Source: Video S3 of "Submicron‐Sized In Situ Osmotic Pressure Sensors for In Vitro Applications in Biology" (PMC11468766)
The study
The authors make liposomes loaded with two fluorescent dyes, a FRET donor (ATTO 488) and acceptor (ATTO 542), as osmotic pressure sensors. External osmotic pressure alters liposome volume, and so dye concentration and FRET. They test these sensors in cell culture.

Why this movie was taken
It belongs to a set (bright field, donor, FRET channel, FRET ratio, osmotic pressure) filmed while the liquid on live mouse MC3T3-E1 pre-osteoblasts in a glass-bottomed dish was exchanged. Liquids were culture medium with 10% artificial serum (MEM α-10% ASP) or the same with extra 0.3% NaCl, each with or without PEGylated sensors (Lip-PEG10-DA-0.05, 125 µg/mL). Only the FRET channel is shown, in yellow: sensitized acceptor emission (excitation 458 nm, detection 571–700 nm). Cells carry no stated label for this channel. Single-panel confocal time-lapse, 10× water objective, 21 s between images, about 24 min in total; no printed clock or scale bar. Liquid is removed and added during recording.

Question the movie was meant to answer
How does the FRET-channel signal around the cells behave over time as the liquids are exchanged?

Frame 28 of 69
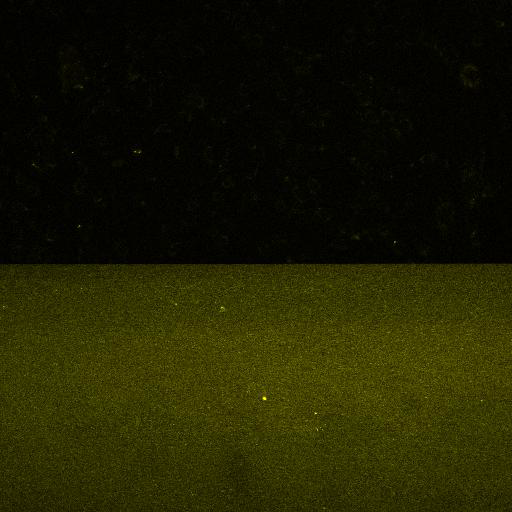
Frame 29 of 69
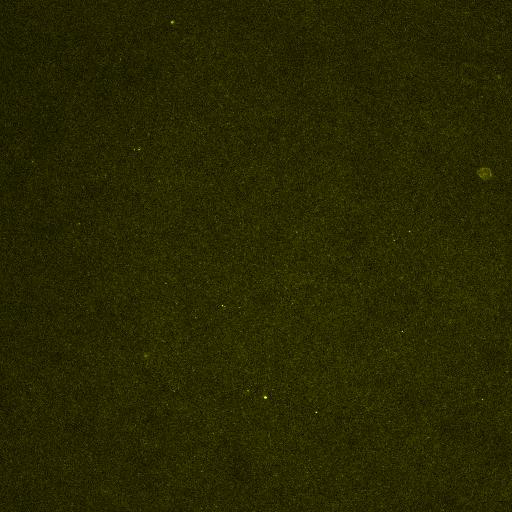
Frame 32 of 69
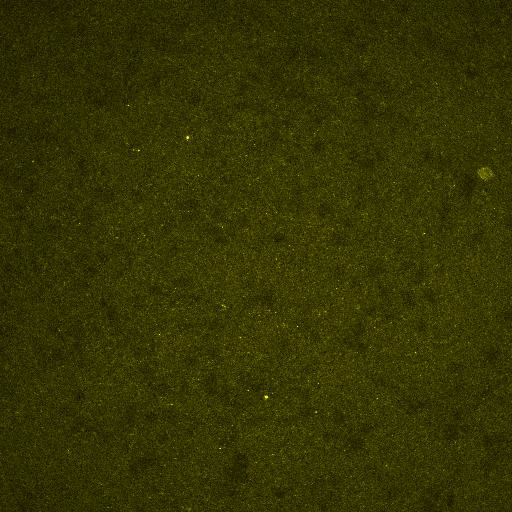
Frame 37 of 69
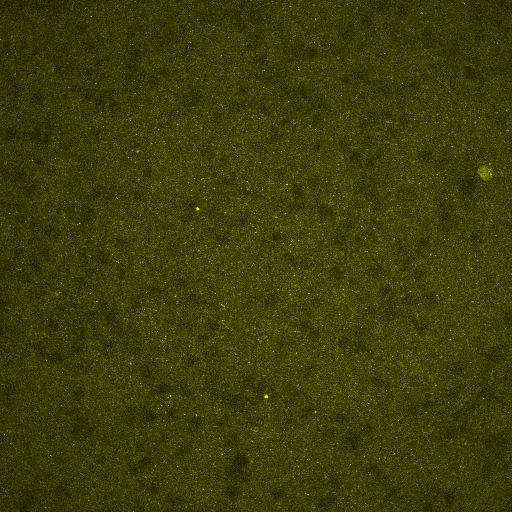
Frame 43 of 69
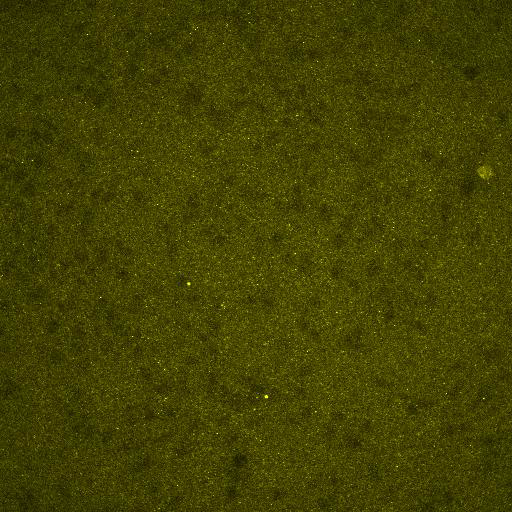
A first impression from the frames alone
Both additions first dim the bath and hide the cell shadows, whatever the direction of the osmotic step. Seen: after each inflow a bright stream gives way within one scan to a dimmer bath with almost no cell shadows, and brightness then climbs for one to two minutes. In frame 28 an elongated shadow near the lower margin is already visible in the bright stream. It is hard to see in frame 29 and returns by frames 31-32. In frames 51-52 shadows are clear inside the bright stream and are lost lower in the same frame 52 scan. Known: cells should swell after the first step and shrink after the second. Inference: the immediate shadow loss is therefore not specific evidence of shrinkage. A shared transient, such as a temperature-driven focus shift, deeper haze or stratified liquid, could cause it. Only the failure of the shadows to return after the second step separates the two exchanges and supports shrinkage. This weakens the use of shadow loss in frame 52 as a fast volume readout.

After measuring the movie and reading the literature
Cell shadows follow cell shape; bath dimming does not
In this one recording the glow dims for a minute or two after each addition of sensor liquid whichever way the salt changes, but the cell shadows differ: most only appear after the dilute liquid, and most are lost for good after the salty liquid, just as the cells visibly contract.

The decisive tests cannot be run: there is no isotonic exchange, focus lock or volume dye, and all five movies are one recording. What follows is bounded by that.

Cells exclude the fluorescent liposomes, so a thick cell appears as a dark patch. The first reader proposed that both additions first dim the bath and hide the patches, making their loss poor evidence of shrinkage.

The dimming is real after 2 of 2 sensor additions. A bright stream gives way to a dimmer bath, recovering with a time constant of about 70-105 s. Donor and FRET move together and their ratio barely changes, so this is not a sensor response. A sensor-free addition is followed by similar recovery of bright-field contrast. A focus shift is my best guess, but its cause is untested and the debris check did not clearly support it.

The shadow half is mostly wrong for the first addition. Of 89 sites that later hold shadows, only 13 stand above 0.05 depth in the frame 28 stream, about the random rate; 42 do in frame 29 and 85 in frame 36, and 66 of 89 deepen from frame 28 to 29. The elongated clump that the reader saw does halve and return, and a small donor dip agrees with it. A shared contrast loss of up to about twofold may therefore exist, but it does not describe most cells.

At the second addition shadows go and stay gone. Sites above 0.05 fall from 221 of 237 in frame 51 to 109 in frame 52 and 41 in frame 69 (random 9%), while the bath brightens again; in the still-bright top of frame 52, 25 of 32 have already lost depth. Bright field shows cells contracted, dark and granular by frame 52. At the same 237 sites the textured area is smaller than in frame 50 at 183 in frame 52 and 199 in frame 54, against a chance-level 116 in frame 51. At 54 sites it was not smaller in frame 52. This is outline and texture, not volume.

Thus the caution about brightness is right, but frame 52 shadow loss is not merely the shared transient: lasting contraction is the better account, with the exact speed uncertain. Slow mixing may have delayed first-phase shadows.

S17 and S18 show the inflow moments; the passages read discuss neither dimming, shadows nor cell shape. Exclusion contrast with hyperosmotic shrinkage is known (PMC10850064), as is thermal focus drift (PMC13336770). Nothing biologically new remains.

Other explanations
(a) Shared transient alone hides shadows. For: dip in both; elongated clump halves and returns; 23/89 sites not rising. Against: 66/89 sites deepen from frame 28 to 29; after the second step sites above 0.05 keep falling 109 to 41 of 237 while the bath brightens; the bright stream of frame 51 keeps 0.71-0.82 of template slope, though about 0.9 just above it, and donor depth there falls to 0.023 from 0.089, which is against a clean separation in the donor channel. Sole cause about 10%; modifier up to about twofold likely.
(b) Stratified or slowly mixing liquid. For: slow shadow growth in frames 29-35, where residue is sensor-free. Against as the shared cause: residue carries sensors in the second exchange. About 30% as contributor to the first rise; not excluded.
(c) FRET response makes the dimming: ratio nearly flat while both channels rise; under 5%.
(d) Bleaching or clipping: signal recovers upward, saturated fraction 1e-5; under 3%.
(e) Dye entry or binding to damaged cells. For: lasting loss; donor depth slightly negative, -0.02 to -0.03. Against: simultaneous contraction; entry of large liposomes within one scan is implausible (inference). About 5%.

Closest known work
Nearest: PMC10850064 (opened), fluorescence exclusion volume of adherent cells with external dye; hyperosmotic shock shrinks RPE1 cells (n = 24, no lag at 2 min). Same: negative contrast from excluded dye, hyperosmotic loss. Differs: calibrated chamber height, dextran, other cells.
PMC8700764 (opened): volume by exclusion of an absorbing dye in HeLa and 3T3 under osmotic challenge; not confocal, long term.
PMC13336770 (opened): severe focus drift upon temperature shift; bacteria, large cooling; temperature is not known here.
PMC10579240, PMC8649806: search abstracts only, osmotic swelling and shrinkage of cells.
Left as new: nothing biological; only the caution specific to this recording.

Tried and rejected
Stuck bright dot as focus marker: search window missed it, output is noise, not used. Stuck debris: inconclusive and partly against a focus shift. Bright-field correlation for frame 28: ambiguous because of line noise, so frame 28 cell shape rests on viewing. Bright-field contrast in frames 12-13 and 27-28: corrupted by pipette shadow and lines. Site selection on later frames biases depth toward those frames; checked with held-out frames 43 (80/89 above 0.05), 47 and 51 (210 and 221/237), and a shift search of ±5 px in frame 28, which did not reveal hidden shadows (mean depth 0.005). Template slopes in sensor-free rows are negative (cells slightly brighter) and not interpreted. Per-site counts are shadows, which may merge touching cells.

